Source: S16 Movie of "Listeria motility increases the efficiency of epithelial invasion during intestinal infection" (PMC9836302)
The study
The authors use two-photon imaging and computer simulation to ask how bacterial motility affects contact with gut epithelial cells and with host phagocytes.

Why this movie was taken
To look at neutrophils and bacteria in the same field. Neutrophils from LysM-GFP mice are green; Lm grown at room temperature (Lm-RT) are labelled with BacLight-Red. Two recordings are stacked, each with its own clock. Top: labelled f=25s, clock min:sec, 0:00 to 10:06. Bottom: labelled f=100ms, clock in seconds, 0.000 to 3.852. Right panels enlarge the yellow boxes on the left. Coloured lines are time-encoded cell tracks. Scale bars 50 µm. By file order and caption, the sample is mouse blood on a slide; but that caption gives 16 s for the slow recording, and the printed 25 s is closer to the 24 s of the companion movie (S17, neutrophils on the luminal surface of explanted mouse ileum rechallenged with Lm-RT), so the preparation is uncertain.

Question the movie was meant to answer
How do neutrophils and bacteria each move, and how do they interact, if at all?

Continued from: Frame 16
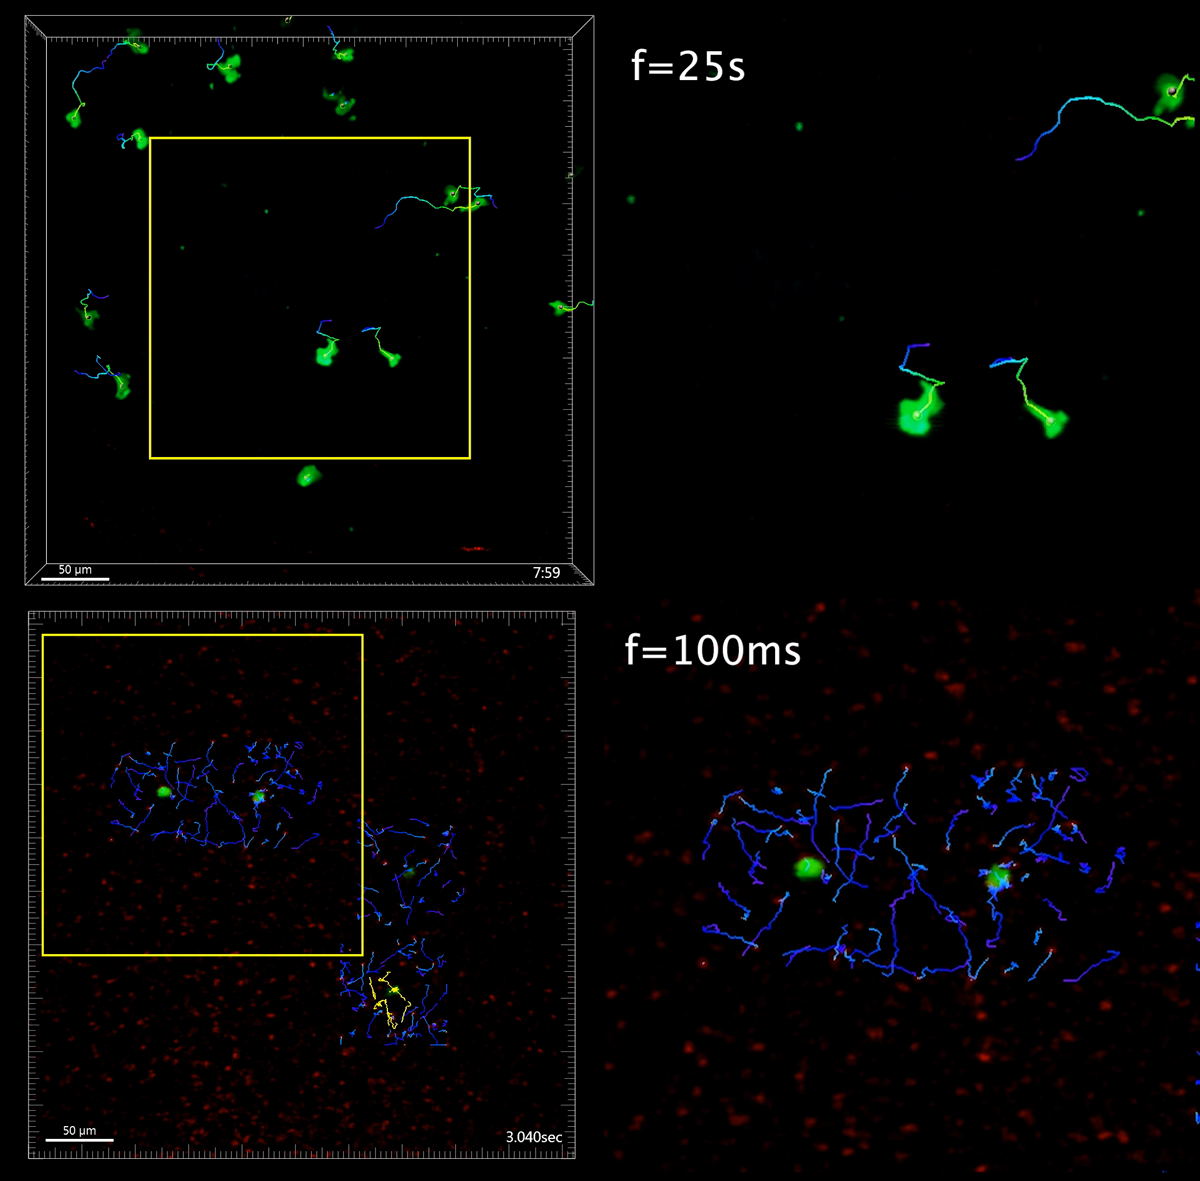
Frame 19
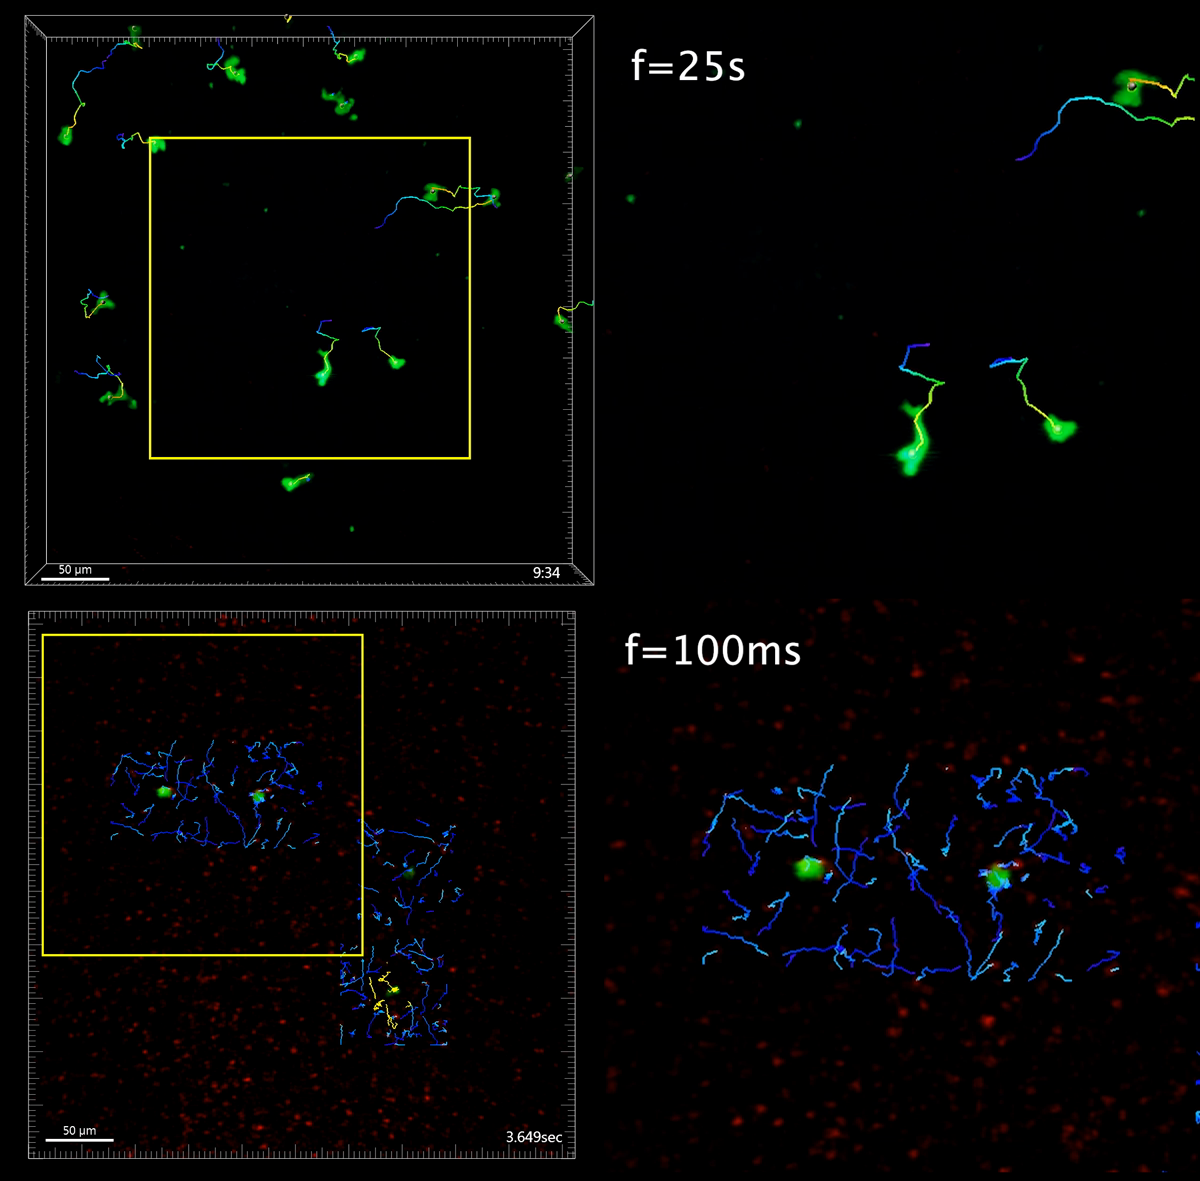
The neutrophils are again switching between advance and tail retraction. The larger central cell turns its broad front into one narrow axis: it stretches to about 28 µm, with a bulbous front and a trailing rear lobe, and crawls about 12 µm in 95 s. Its neighbour pulls in its thin tail, probably by myosin contraction and loosening of rear adhesions, and becomes a compact lobed cell whose centre moves only about 5 µm. The pair, about 54 µm apart, still do not approach each other.

The upper pair have now passed each other and separated to roughly 45 µm, which supports sliding past and argues against lasting adhesion or attraction.

In the fast recording, bacterial signal reappears beside one neutrophil at changing positions within fractions of a second, as passing swimmers or one moving along the cell would. At the other, a signal that had kept its place for about 3 s now lies some 4 µm further out, so its bacterium may be starting to leave or slide along the surface. Short, tangled tracks overlap that cell, but they are weak evidence on their own, because similar tracks occur away from neutrophils and GFP bleed-through can be mistaken for bacteria. Uptake is not evident.

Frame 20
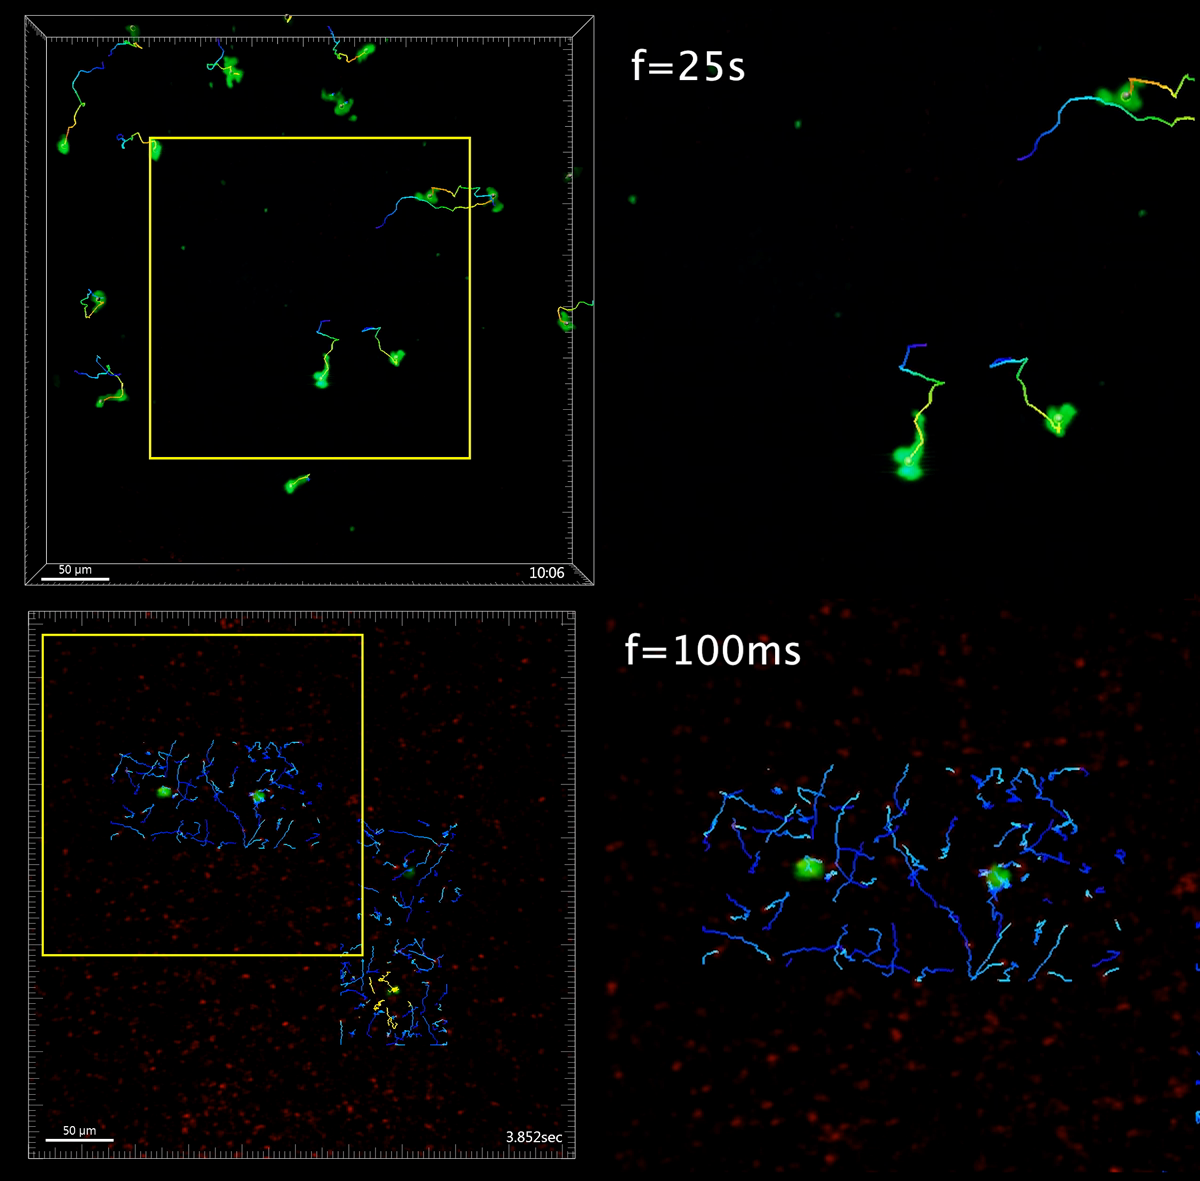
The neutrophils are still reorganising their polarity at the end. Over 32 s, the larger central cell draws its flared rear lobe into a thin tail while its body gathers into a two-lobed front, probably through rear myosin contraction, and advances a few micrometres. Its neighbour turns back, moving about 4 µm as it spreads two lobes away from its former heading, so its earlier compact shape was probably a pause before repolarising. The pair remain nearly 60 µm apart, and the upper two stay separated, each now lying on a stretch of the other's earlier path.

In the last 0.2 s, bacterial signal beside the neutrophils dims or shifts further, as expected if stopped bacteria are leaving or their label is fading; the tangled tracks over one cell cannot separate attachment from projection.

Overall, neutrophils crawl with frequent turns while bacteria move far faster in unrelated directions, so encounters begin by bacterial swimming. They are not all fleeting, however: three signals stayed beside the two enlarged neutrophils for about 2 to 3 s, much longer than most bacteria stay anywhere else. Four seconds is too short to judge engulfment, and the slow recording shows few bacteria.

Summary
Neutrophils crawl slowly by repeatedly remodelling their front and rear, while room-temperature *Listeria* move far faster, probably by flagellar swimming. In the slow recording, one neutrophil polarised by 3:11 and ran persistently along an arc, at up to about 12 µm/min. The two central neutrophils turned repeatedly instead. The larger spread opposing lobes (3:11), reversed into one of them (4:47), stretched to about 30 µm (6:23), then turned and crawled on with a tail (7:59 to 10:06). Its neighbour also forked, paused and repolarised. The pair came within about 32 µm by 6:23, then separated to nearly 60 µm. Another pair seemed to slide past each other between 6:23 and 9:34. Actin protrusion and myosin contraction probably drive these changes, but neither was labelled.

In the fast recording, bacteria typically covered about 4 µm, and the fastest about 10 µm, in 0.6 s in unrelated directions, while the neutrophils barely changed over 3.852 s. A few bacterial signals instead stayed beside neutrophils for 2 to 3 s.

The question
The movie answers how each cell moves clearly, and how they interact only partly. Slow frames from 1:36 to 10:06 show neutrophils crawling independently past nearly stationary specks. Fast frames from 0.607 to 3.852 s show rapid, variously directed bacterial tracks, with no common convergence on neutrophils. Encounters therefore seem to start from bacterial swimming, but some last. Two signals flanking one neutrophil held their places from 0 to at least 2.4 s, and one beside the other neutrophil from about 0.4–0.6 to 2.4 s. Only about one bacterium in twenty elsewhere stayed put for 2 s. This supports stopping or attachment, although a projected view cannot prove contact, and tangled tracks over cell bodies may include GFP bleed-through. No pursuit or uptake is evident, but neither is excluded: the fast recording is too short to judge engulfment, and the slow one shows few bacteria. With the preparation uncertain, extension to the gut lumen is unsafe.

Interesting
First, bacteria stop beside neutrophils that do not visibly move toward them. *Salmonella* stop for seconds beside rounded cells and beads by physical trapping (PMC3406100), so specific binding is not required. I am fairly confident of the stops, which are few, and not of their cause. Compare neutrophils with cell-sized beads in longer fast recordings, using motile and non-motile bacteria.

Second, neutrophils under the same conditions steer in two ways: one bends a single stable front, others choose between competing lobes (3:11 to 7:59). Activation state or adhesion may set the mode. The contrast is clear in few cells, its cause unknown. Image an actin reporter over many cells while varying substrate adhesion.

Third, the two neutrophils that passed each other each ended on part of the other's earlier path (10:06). They could be following deposited membrane or chemoattractant, but one crossing makes chance more likely. Compare path overlap with randomised tracks, then block leukotriene B4 receptors.

Fourth, bacteria scattered through the slow field at 0:00 fall to about a seventh by 1:36 and are nearly absent by 3:11, although bright streaks appear at 7:27 and 7:59. Departure, settling and label fading could all contribute. Fading is plausible because bacterial signal also falls by over a third within 4 s in the fast recording, and the streaks look like unfaded newcomers. I am confident of the loss, not its cause. Stable fluorescent-protein expression, non-motile mutants and deeper stacks would separate these.

